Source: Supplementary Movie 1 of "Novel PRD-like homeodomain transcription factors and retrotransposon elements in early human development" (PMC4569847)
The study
The authors collect human oocytes, zygotes and single cells (blastomeres) of cleavage-stage embryos donated after infertility treatment, and sequence the RNA of each cell separately to study gene expression in the first three days after fertilization.

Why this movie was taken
It demonstrates how individual blastomeres are obtained for sequencing. It shows one representative day 3 embryo at the 8-cell stage. According to the methods, cleavage-stage embryos were frozen at the 4-cell stage on day 2, thawed and cultured further. The embryo is held with a holding pipette, laser pulses are aimed at the zona pellucida (the coat around the embryo), and blastomeres are aspirated one by one. The laser target area is about 40 µm across. Single view, transmitted light, no fluorescent marker or genetic modification. The optics are changed to a wider view during the movie, so apparent sizes are not comparable throughout. No clock or scale bar is given; frame interval and playback speed are not stated, and many frames are repeats.

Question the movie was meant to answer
How do the zona pellucida and the individual blastomeres respond to this procedure, and in what condition are they afterwards?

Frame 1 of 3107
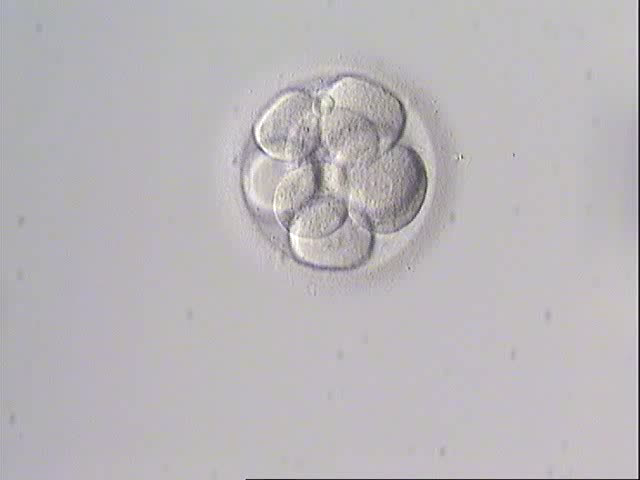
This is a human embryo on its third day, when cleavage divides the zygote's cytoplasm into smaller cells without overall growth. The zona pellucida, an extracellular coat of cross-linked glycoprotein filaments, holds the blastomeres together while their own adhesion is still weak. In human embryos generally, strong E-cadherin-dependent compaction comes later, around day 4, and the major activation of the embryonic genome falls around the four- to eight-cell stage. That is why each cell's RNA is of interest here. The laser will test whether the coat can be opened locally by heat, and suction will test whether each cell can deform, leave its neighbours and keep its membrane sealed.

At present the embryo looks intact and uncompacted. About eight blastomeres overlap in depth, each keeping a smooth, rounded outline with clefts between neighbours, and their finely granular cytoplasm shows no obvious sign of lysis, so they appear to have survived thawing. They differ somewhat in apparent size, perhaps from unequal or asynchronous division, though focus and overlap contribute. A small sphere between two cells could be a polar body or a cytoplasmic fragment. The zona is an unbroken ring, separated from the cells in places by fluid-filled perivitelline space.

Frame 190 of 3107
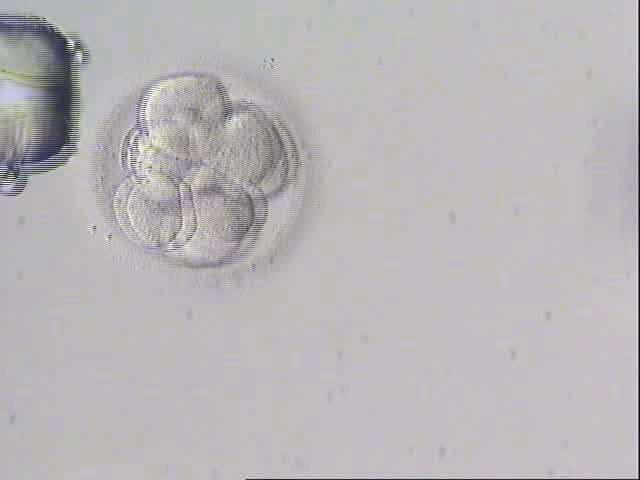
The embryo is still undisturbed biologically and moves as a single unit: the zona carries all the blastomeres with it, so their weak mutual contacts bear little of the load. For most of this interval the cells kept the same shapes and neighbours while the embryo was only shifted. None divided, compacted or lysed, as expected if the span is short compared with a cleavage cycle of many hours.

The different arrangement of blastomeres now visible most likely comes from refocusing and the embryo rolling as it is moved, which brings other cells into view, rather than from cells migrating. The doubled cell edges are a motion artefact of video capture, not blebs or extra membranes. A blunt glass tool, probably the holding pipette, has come close but does not yet appear to touch the zona. The coat remains round and unbroken, so its mechanical strength and the cells' response to suction are still untested.

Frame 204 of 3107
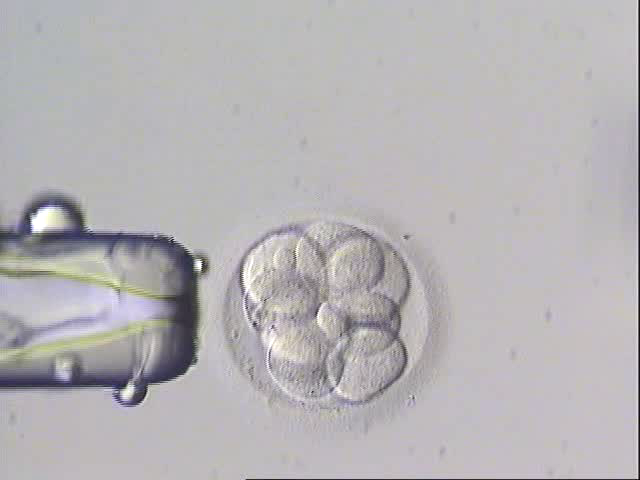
The embryo is still passive and unopened, and it has probably rolled inside the medium so that another face is now in view. The blastomeres took up their new apparent arrangement early in the interval and then kept it, which fits rotation plus refocusing rather than cells crawling past one another. They remain rounded and overlapping with distinct boundaries, so cortical tension still dominates over cell-cell adhesion, and compaction has not begun.

This view shows several small bodies, one near the centre and others wedged between peripheral cells. Polar bodies could account for some, but at least one is probably a cytoplasmic fragment, common in human embryos; overlapping cell edges could mimic others. Such fragments usually lack a nucleus and would not stand in for a blastomere in sequencing.

The tool's thick wall and narrow bore support its identification as the holding pipette. A gap still separates it from the zona, which shows no dimple or breach, so neither suction nor laser has visibly acted yet.

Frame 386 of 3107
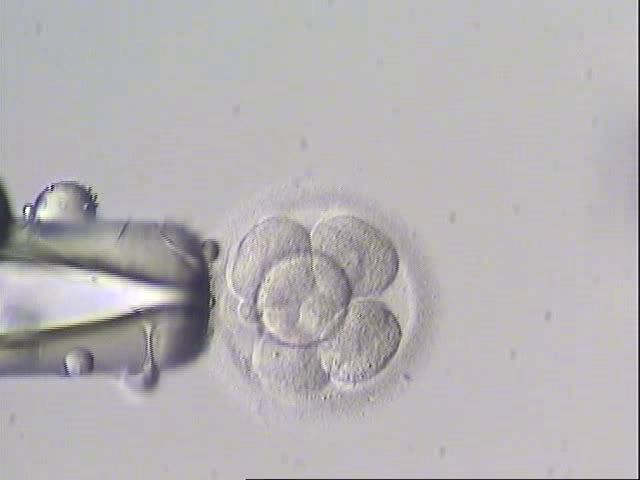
The embryo remains intact and biologically quiet while the holding pipette closes in. The pipette tip now reaches, or nearly reaches, the outer zona, but the coat shows no dimple and no cell is drawn toward the bore. Late in the interval embryo and tip shift by the same small steps, so light contact may already have begun, although a stage movement would look alike.

The blastomeres' outlines change in steps with focus while their broad arrangement persists and the embryo does not turn further in the plane, which favours optical sectioning through a stacked embryo here. A large round blastomere now lies across its neighbours at a different depth. About five cells are distinct; the others are probably out of focus rather than lost, since no cell visibly ruptures or leaves.

The cells flatten against each other where they touch, but open clefts remain between their rounded outer surfaces, which should favour separation later. A small body beside the zona could be a polar body or fragment; the rounded profile within the central cell's outline is probably an overlapping fragment, though a nucleus cannot be excluded.

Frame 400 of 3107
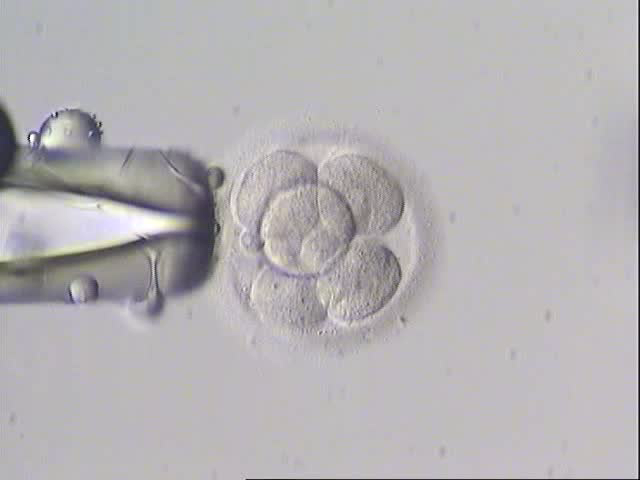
The embryo is now mechanically coupled to the holding pipette, most likely by gentle suction on the zona. The two travel together over nearly a blastomere's diameter. While the movement is fast the embryo trails the tip slightly, and its far side trails more than the side near the tip. That lag fits an embryo towed against the drag of the medium, whereas a stage movement should carry both equally; a slight tilt could add to it. Suction has still not visibly deformed the coat, but this towing is the first clear evidence that it grips.

The zona stays round with no visible dimple, so its cross-linked glycoprotein network evidently resists this load and transmits the pull to the whole embryo. The blastomeres keep their order and rounded shapes, apart from slight shifts that fit a small tilt or focus change, and none blebs or lyses.

Arcs within the central cell align with its neighbours' borders, so they are probably underlying cell edges seen through translucent cytoplasm, making a nucleus less likely there. The laser has left no visible opening.

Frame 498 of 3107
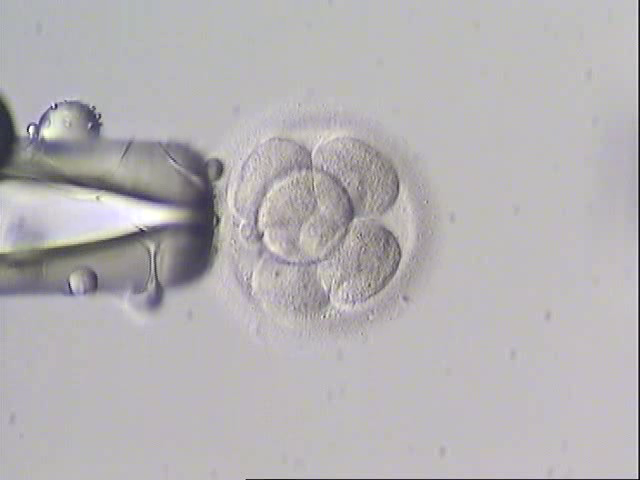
The embryo remains attached to the holding pipette, and the grip holds as the movement stops. The tip comes to rest early in the interval, and the side of the embryo away from it, including a speck at the outer zona, goes on a little farther until it has caught up. The embryo therefore probably pivoted slightly about its attachment as drag fell away, which strengthens the case for suction on the zona. Afterwards both are nearly still.

The blastomeres keep their neighbours and largely turn with the coat, as expected if the zona transmits the load to loosely adhering cells packed inside it. Slight outline changes fit this turn or a small change of focus.

The zona shows no dimple or gap, and no blastomere blebs, lyses or divides. Handling has so far changed the embryo's position and orientation without visible injury; laser opening and aspiration remain untested.

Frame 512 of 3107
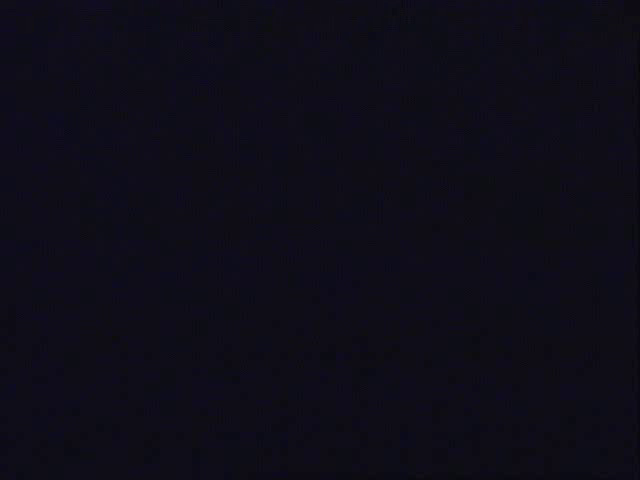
The embryo's condition cannot be read in this interval, because the light path is almost certainly interrupted as the optics are changed. The zona, blastomeres and pipette disappear together while the field is still partly lit, and then everything goes dark. Lysis, cell departure or laser damage would leave a coat, debris or the glass tool behind, so this is not a biological event. Several background specks keep their positions after the embryo has vanished, so they lie in the camera or optics and say nothing about the medium or the embryo's movement.

A brief interruption should leave the cells physiologically much as they were: uncompacted, loosely adherent and enclosed by an apparently intact zona. That is an inference, and neither the pipette's grip nor the coat's integrity can be confirmed until the image returns. Any later size change may reflect magnification, not shrinkage.

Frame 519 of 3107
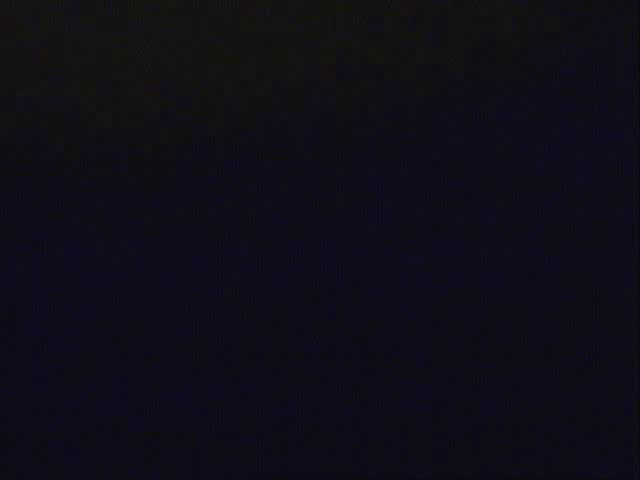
The embryo's state is still unreadable, because the field stays almost black and no zona, blastomere or pipette can be made out. The only change is a faint glow entering from one edge, broad and without structure, which fits light beginning to return as the optics are changed. A cell response or a laser pulse would be a poor explanation, since there is no embryo outline for the light to belong to.

Nothing here shows injury or recovery. The blastomeres are presumably still uncompacted and metabolically active inside their coat, since cleavage-stage cells change shape or divide over much longer times than a short optical switch would take, although the real duration is not given. When the image returns, the useful checks will be whether the zona is still a closed ring, whether the cells keep smooth, unblebbed outlines, and whether the pipette still holds the embryo.

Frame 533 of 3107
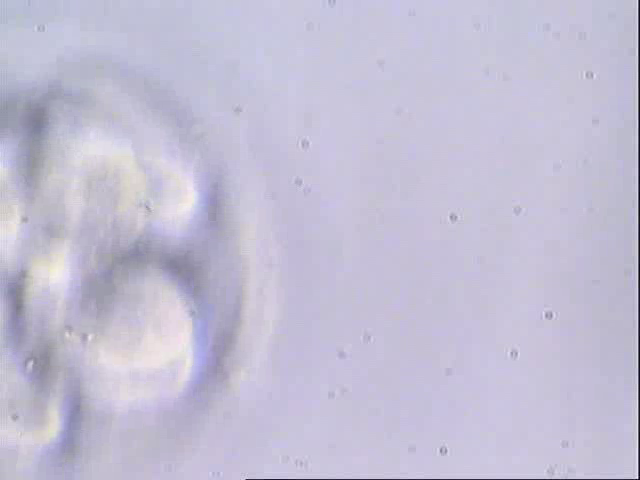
The embryo has come through the optical interruption as a recognisable, still uncompacted group of cells inside its coat, which supports the earlier inference that the blackout was not a biological event. The flash of saturated light before the image returned fits the camera readjusting to full illumination; a laser pulse would act on a small patch of zona rather than fill the whole field.

Several blastomeres keep rounded borders with deep clefts between them, so their cortical tension still outweighs adhesion. The zona follows as a continuous, blurred arc on the side in view, with perivitelline space beneath it and no obvious gap. The embryo is out of focus and only partly in the field, so the cells' bright, smooth look and lost granularity say nothing about their health, and a small breach or bleb could be missed. A few sharper specks over the cells could be granules or debris on the coat, or dirt in the optics. The pipette is not visible, so its grip remains unconfirmed.

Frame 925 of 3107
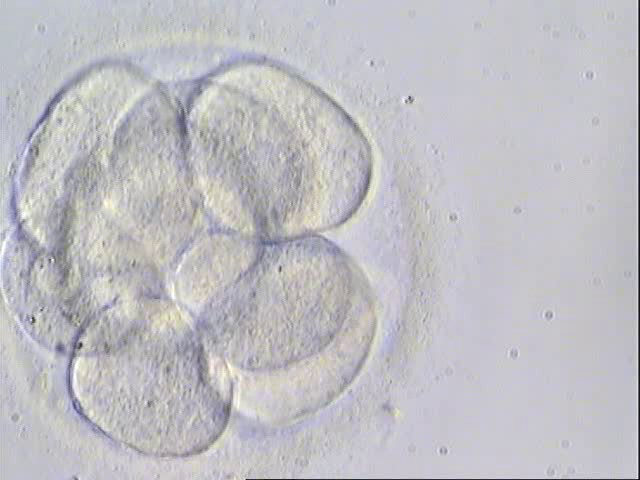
The embryo has come through the change of optics in good visible condition, and it remains uncompacted and unopened. Once it is centred and brought into focus, early in the interval, its blastomeres show continuous, smooth borders and evenly granular cytoplasm, confirming that the earlier loss of texture was optical. Some of the specks over the cells travel with the embryo, so they belong to it or its coat; others stay fixed and lie in the optics. The cells then hold their shapes and neighbours, with no blebbing, lysis or division.

Several neighbours press against each other along fairly broad, flattened contacts. Their outer surfaces still round up at deep clefts, and a small gap persists where cells meet near the centre, suggesting that cortical tension still limits spreading of the contacts. The darker crescents and lens shapes are probably overlapping cells rather than nuclei. The small central profile may be a fragment or part of a deeper blastomere.

The zona is softly focused and partly outside the field, but its visible arc shows no laser opening. No pipette is visible.

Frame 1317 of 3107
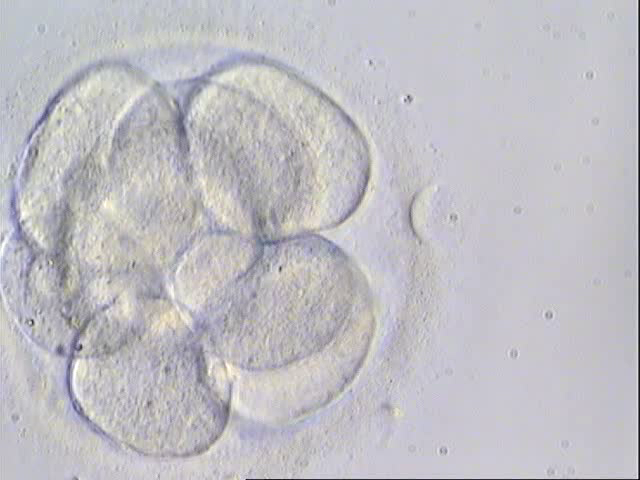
The zona has now lost material locally, most likely to the first laser pulse. For most of the interval the embryo stays unchanged; then, late and abruptly, a smooth curved notch appears in the coat near the cleft between two blastomeres. It is open toward the medium, with its rounded floor toward the perivitelline space. Lasers of this kind generally heat water in a tiny volume, and that heat breaks down the glycoprotein network. A clean, rounded edge with the adjoining coat still in place fits such confined heating better than tearing. A bubble could give a similar arc, so its persistence will be a useful check.

The notch takes away most of the coat's visible thickness: its floor lies close to the inner side of the granular band, where a thin wall seems to remain. Soft focus prevents me from confirming that this inner layer is closed. The two nearest blastomeres keep smooth borders, granular cytoplasm and their mutual contact, without blebbing or lysis. The fluid-filled space probably helps by separating them from the heat, but delayed thermal injury cannot be judged yet.

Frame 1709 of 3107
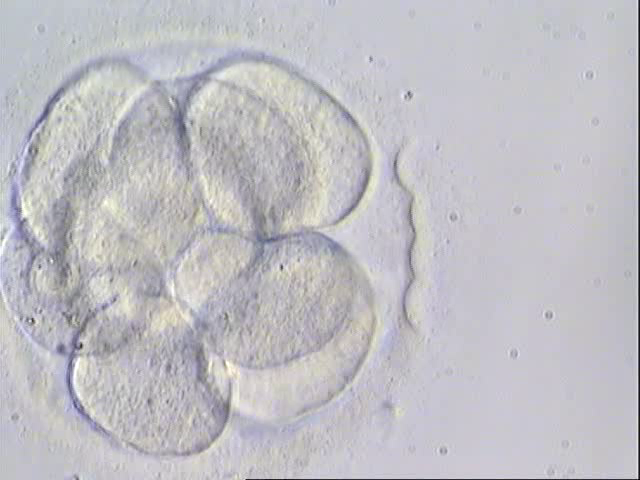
The zona is being removed stepwise, most likely by separate laser pulses, each destroying only a small patch of the glycoprotein network. The first notch keeps its position and curvature, which makes my earlier bubble alternative unlikely. Two more notches then appear in turn along the coat on one side of it, and a fourth appears late on the opposite side, beside the upper blastomere. Their similar curvature and overlapping edges give a scalloped margin, as expected from repeated brief heating. Between pulses the cut edges neither spread nor gape, so the coat is probably under little tension and has no visible means of repair.

Some inner zona probably remains behind the scallops, so this may still be thinning rather than a full breach; soft focus leaves that open. The nearby blastomeres keep their smooth borders, granular cytoplasm and mutual contact. Even the one nearest the fourth notch shows no blebbing or lysis, so any heat reaching it has caused no visible immediate injury.

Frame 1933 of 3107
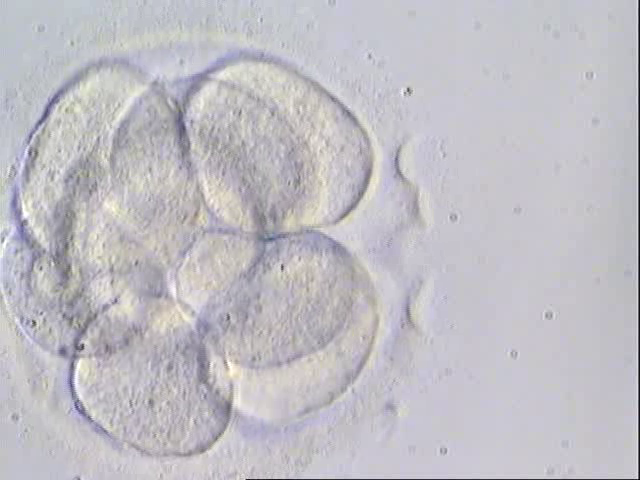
The zona now appears to be breached in at least this optical plane, most likely because further laser heating removed the inner layer left behind the scallops. The coat holds steady at first. The middle of its margin then disappears in a single abrupt step, opposite the cleft between two blastomeres, leaving rounded stumps on either side and faint, hazy material between them. The pauses between the earlier notches were far longer than this step, so one pulse aimed at the thin remaining wall is the simplest reading. The haze may be zona above or below focus, so the opening may not be complete through the coat's depth.

The gap then barely changes, and no cell bulges into it, so neither coat tension nor pressure inside is visibly forcing it open. A small, reversible shift of the whole embryo late in the interval leaves it as it was. It is roughly a third of a blastomere's diameter, so a cell would have to deform strongly to pass unless more zona is removed. Both nearby blastomeres keep smooth borders, granular cytoplasm and their contact. They show no immediate blebbing or lysis, although sublethal heat stress would be invisible here.

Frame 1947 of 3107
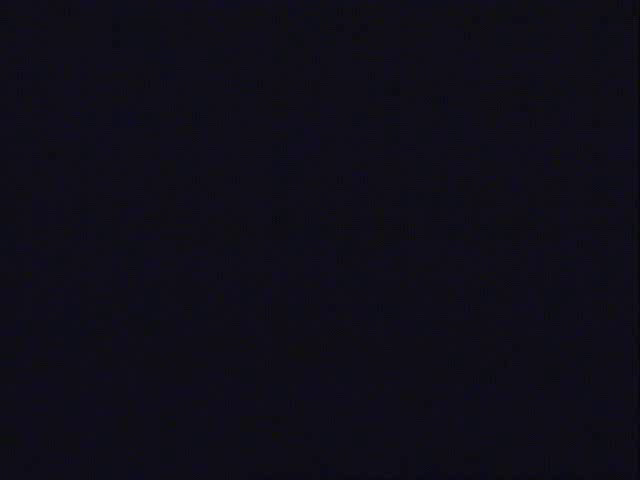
The embryo cannot be assessed here, because the light path is almost certainly interrupted again for the change to the wider view. The zona and all the blastomeres vanish together before the field goes fully dark, while faint fixed specks are still visible. Lysis or aspiration would not remove every cell and the coat at once, so this is no response to the laser.

The blastomeres are presumably still uncompacted and sealed behind the opened zona, but that is inferred. What differs from the first blackout is that the coat now has a gap, so a cell could in principle begin to herniate unseen. I think this is unlikely, since nothing bulged into the gap while it was in view. When the image returns, the checks are whether the gap is unchanged and whether the cells next to it remain smooth and granular, without delayed blebbing from heat.

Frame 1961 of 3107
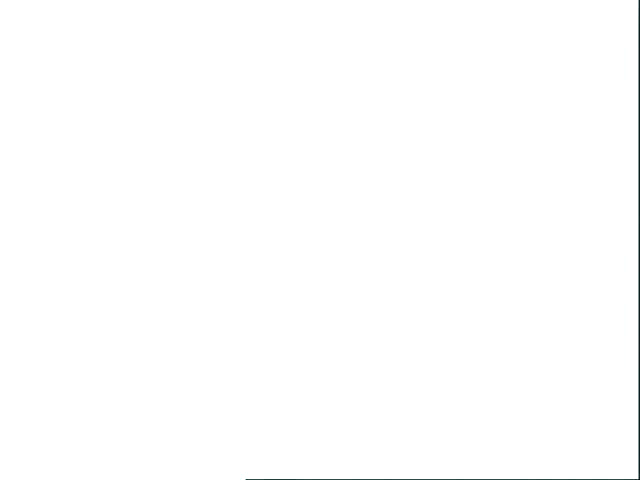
The embryo still cannot be read: the field passes from near-black to complete saturation with no zona, blastomere or pipette outline at any point. This repeats the dark-then-saturated order of the first optical switch, so it most likely marks full light returning to a camera that has not yet readjusted. A laser pulse is a poor explanation, because it heats a small spot on the coat and would not fill the field, and the earlier notches appeared without any such flash.

The saturation therefore says nothing about the cells' health or the gap in the zona. The embryo came through the first interruption with smooth, granular, uncompacted blastomeres, so I expect the same here, though this time the coat is open. Whether a cell has begun to herniate, or a delayed heat response such as blebbing has appeared, remains untested until the exposure settles.

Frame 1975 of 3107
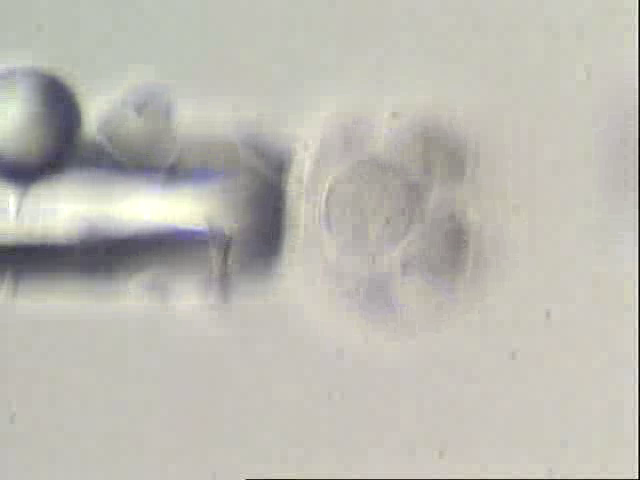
The embryo has survived the second optical interruption as a recognisable, uncompacted group of cells, so the blackout was again not a biological event. In the wider view, about five blastomeres can be made out. The central one keeps a smooth rounded border and granular cytoplasm, and clefts still separate its neighbours, so I see no obvious collapse or delayed blebbing. Soft focus hides the others' membranes. The zona remains roughly circular, as expected if laser damage stayed local, but its gap cannot be identified and no cell clearly herniates from it.

The holding pipette lies beside the zona without visibly dimpling it. The two shift together as the image settles, which fits stage movement as well as suction.

The pale, rounded body over the pipette is not a freed blastomere: it sits at the same place on the glass as the droplet or bubble seen there before the first change of optics. Nothing has been extracted yet, and the embryo's cells are all presumably still inside the coat.

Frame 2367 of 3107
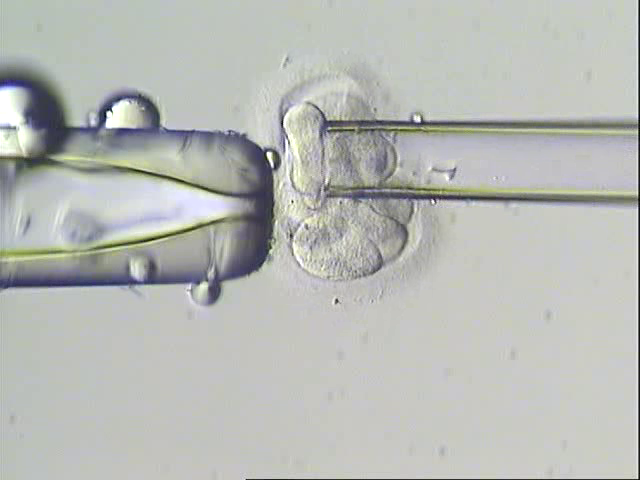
The embryo is now giving up its blastomeres: one has been drawn out and a second is being aspirated. In sharp focus, the zona shows the scalloped opening unchanged, facing away from the holding pipette, and no cell has herniated. A wide biopsy pipette enters through it, indents coat and cells, and settles against the blastomere beside the opening. That cell first sends a small rounded lobe into the bore, then flows in as a granular column with a smooth front, as expected if the cortex deforms while the membrane stays sealed. The pipette is then pulled back, and the cell leaves with it.

The coat springs back to nearly round with its gap, so the cut zona is still elastic. The remaining blastomeres round up again without visible lysis, suggesting that the contacts with the departed cell yielded before any membrane did. That cell looked whole inside the bore; its state after release is unseen.

The pipette has returned, and a second blastomere is bent across its mouth. Granular cytoplasm with a rounded front inside the bore is probably that cell's leading part, although an underlying cell could look similar. Its border remains smooth.

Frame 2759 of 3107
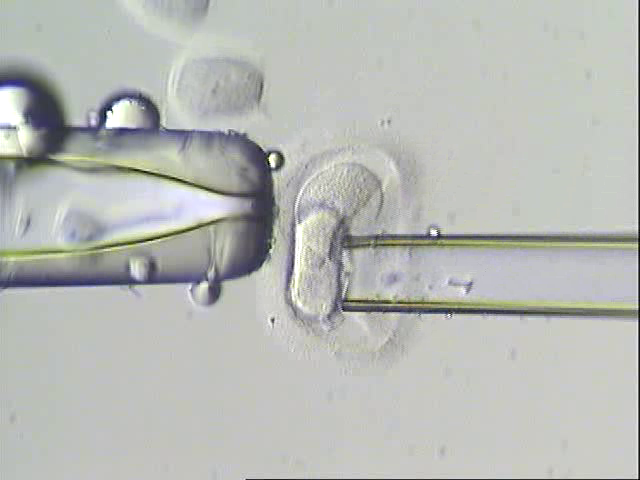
The embryo is being dismantled cell by cell, and the blastomeres stay visibly whole. The second one, bent across the pipette mouth, flows completely into the bore and leaves. The zona repeatedly flattens under the pipette and springs back to nearly round with the same scalloped gap.

One attempt fails in an informative way: a lower blastomere sends a rounded tongue into the bore, then slips back among its neighbours when the pipette withdraws. The deformation is thus largely reversible, although a rounded knob remains on that side, perhaps a lasting bulge or the edge of a neighbour. At the next approach a lower cell is drawn in, with a smooth front inside and a rounded rear cap outside, and a second lower cell follows. Another, near the holding pipette, is then taken, and the last of these are seen as single rounded bodies within the bore. Two large blastomeres remain, with small round bodies on them, and the pipette is flattening the lower one without having drawn it in.

Two isolated, granular cells now lie outside the coat, probably blastomeres expelled after aspiration. The clearer one appears as a capsule with nearly flat sides, about as wide as the bore, as if it had kept the pipette's form; its length falls from about 1.6 to about 1.4 times its width, so it may be rounding slowly, though focus changes too. Neither shows obvious lysis. Intact outlines cannot exclude stress-induced RNA changes.

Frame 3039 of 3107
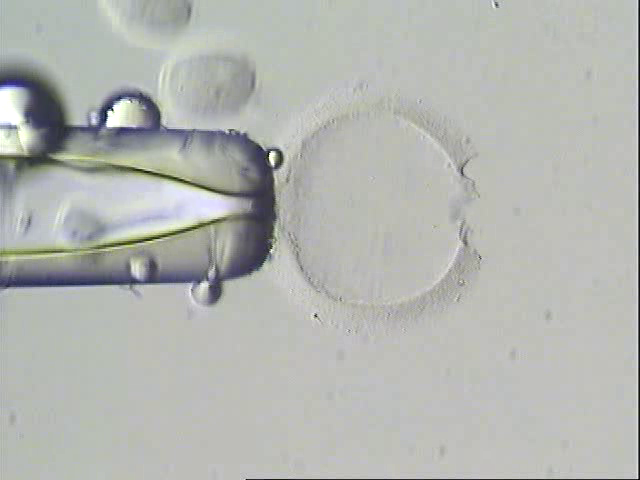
The embryo has now given up its last two blastomeres, leaving only its coat. The lower one begins to enter the pipette while the other stretches into a tapered neck toward it, probably because a remaining contact carries the pull. The contact does not visibly break. Instead the second cell folds round behind the first, so that two nested outlines lie at the mouth, and both then flow in together as a long granular column with a smooth cap outside. The column is several times longer than wide and holds more than two blastomeres' worth of freed-cell volume, which fits two cells in tandem. Their cortices deform strongly without visible rupture.

One small round body was already moving in the empty bore before the first cell entered, so it is a fragment or polar body rather than a suction-induced bleb from that entry; another rounded body at the column's leading end could be a fragment or a bleb.

The zona folds inward around the pipette, then recovers a nearly round shape and holds it while empty, so its own elastic network maintains that shape without support from cells. The scalloped gap shows no obvious tearing, and the clear interior argues against gross lysis, though suction could have removed spilled cytoplasm.

The last cells' condition after release is unseen. Two freed blastomeres remain visible without obvious lysis; the clearer one stays oblong, about 1.4 times as long as wide, with no clear further rounding.

